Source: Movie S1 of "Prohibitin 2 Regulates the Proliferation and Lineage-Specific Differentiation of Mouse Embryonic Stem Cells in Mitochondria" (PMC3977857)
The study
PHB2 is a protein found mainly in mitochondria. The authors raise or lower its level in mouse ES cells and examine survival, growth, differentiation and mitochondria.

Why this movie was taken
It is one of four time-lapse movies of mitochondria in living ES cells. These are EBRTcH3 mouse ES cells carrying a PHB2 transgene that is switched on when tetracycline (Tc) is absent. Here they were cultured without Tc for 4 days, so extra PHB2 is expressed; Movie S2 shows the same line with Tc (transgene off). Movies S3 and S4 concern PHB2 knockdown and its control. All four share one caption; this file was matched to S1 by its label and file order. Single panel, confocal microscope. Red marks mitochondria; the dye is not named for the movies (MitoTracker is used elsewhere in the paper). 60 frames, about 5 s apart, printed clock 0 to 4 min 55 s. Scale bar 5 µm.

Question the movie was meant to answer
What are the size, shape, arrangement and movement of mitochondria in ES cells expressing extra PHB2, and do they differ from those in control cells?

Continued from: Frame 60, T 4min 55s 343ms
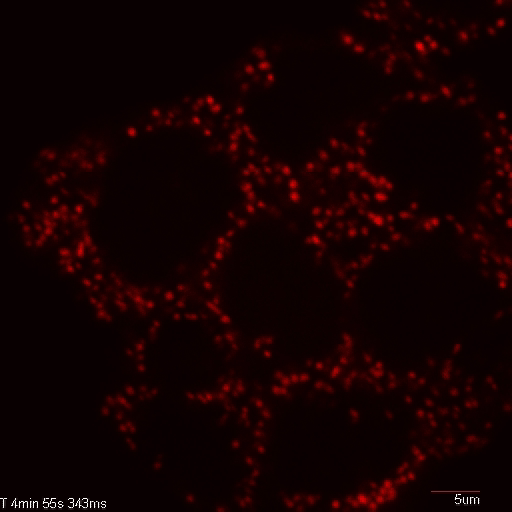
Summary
ES cells carry scant cytoplasm around large nuclei, so their mitochondria occupy thin rims and thicker pockets. In these cells, which have expressed extra PHB2 for four days, the mitochondria are mostly separate grains at 0 s and still are at 4 min 55 s. Within that stable layout they shuffle, pause and form beaded files that mostly last 5–20 s, probably on shared microtubules or in confining cytoplasm. The edge cell's pocket reorganises most. It forms short rows at 10 s, then a two-sided arrangement whose middle is sparsest from about 1 min 55 s to 2 min 20 s. The middle refills from 2 min 30 s to 3 min and thins only partly by 3 min 10 s; an upper crowd gathers at 3 min 30 s and disperses by 4 min 10 s. At the end, grains crowd the lower pocket while the upper ones blur. The late rise in signal under the lowest nucleus suggests that the colony shifts slowly relative to the focal plane. A few rods are probably short tubules. One slides about 1.1 µm, joins a parked grain from about 4 min 25 s to 4 min 35 s and then parts from it. No fusion or division is established.

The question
The movie answers the descriptive half partly and the comparison not at all by itself. Most mitochondria appear about 0.7 by 0.9 µm, close to what the blur of the microscope allows, and round or shortly rod-shaped; a few rods reach about 2–2.5 µm. The frames at 0 s, 1 min 5 s, 2 min 5 s, 3 min 30 s and 4 min 55 s all show separate grains around nuclei, with no lasting network. Motion is local and uneven: some grains shift about 1 µm between samples while others stay put. The Tc control (Movie S2) also shows mainly grains without a lasting network, with somewhat more elongated profiles (about 26% against 20% are more than twice as long as wide) and a few much denser, brighter crowds. How far the pattern changes in 5 s is nearly the same in both. With one field per condition these differences cannot be credited to PHB2. A single optical plane can cut tubules into dots, and 5 s sampling loses identities, so true lengths, speeds and fusion rates remain unknown.

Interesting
First, parked and mobile mitochondria coexist. A bright one between the edge, central and upper nuclei appears within about 0.6 µm of its starting place in all five frames above. Tethering or confinement could hold it. I am fairly confident of the site's occupancy, less of one organelle's identity. Photoactivating single mitochondria while imaging microtubules and ER would test this.

Second, the sliding strand and the parked grain beside the central nucleus join and separate within about half a minute. Joining and parting are clear in this plane; whether membranes fused is open. Photoactivating the strand's matrix would show whether its contents enter the grain.

Third, the edge pocket's middle empties and refills, then thins again weakly. A yielding unstained organelle or tracks along the pocket's sides could cause this; focal shift prevents more than moderate confidence, and the second clearing is marginal. Fast z-stacks with membrane, ER and tubulin labels would decide.

Fourth, a nucleus at the colony's lower edge keeps a dense mitochondrial crescent along its outer flank, though its members change. The cause is a guess, perhaps the centrosome's position or extra cytoplasmic depth there. Centrosome and membrane labelling in three dimensions, with brief nocodazole treatment, would separate these.

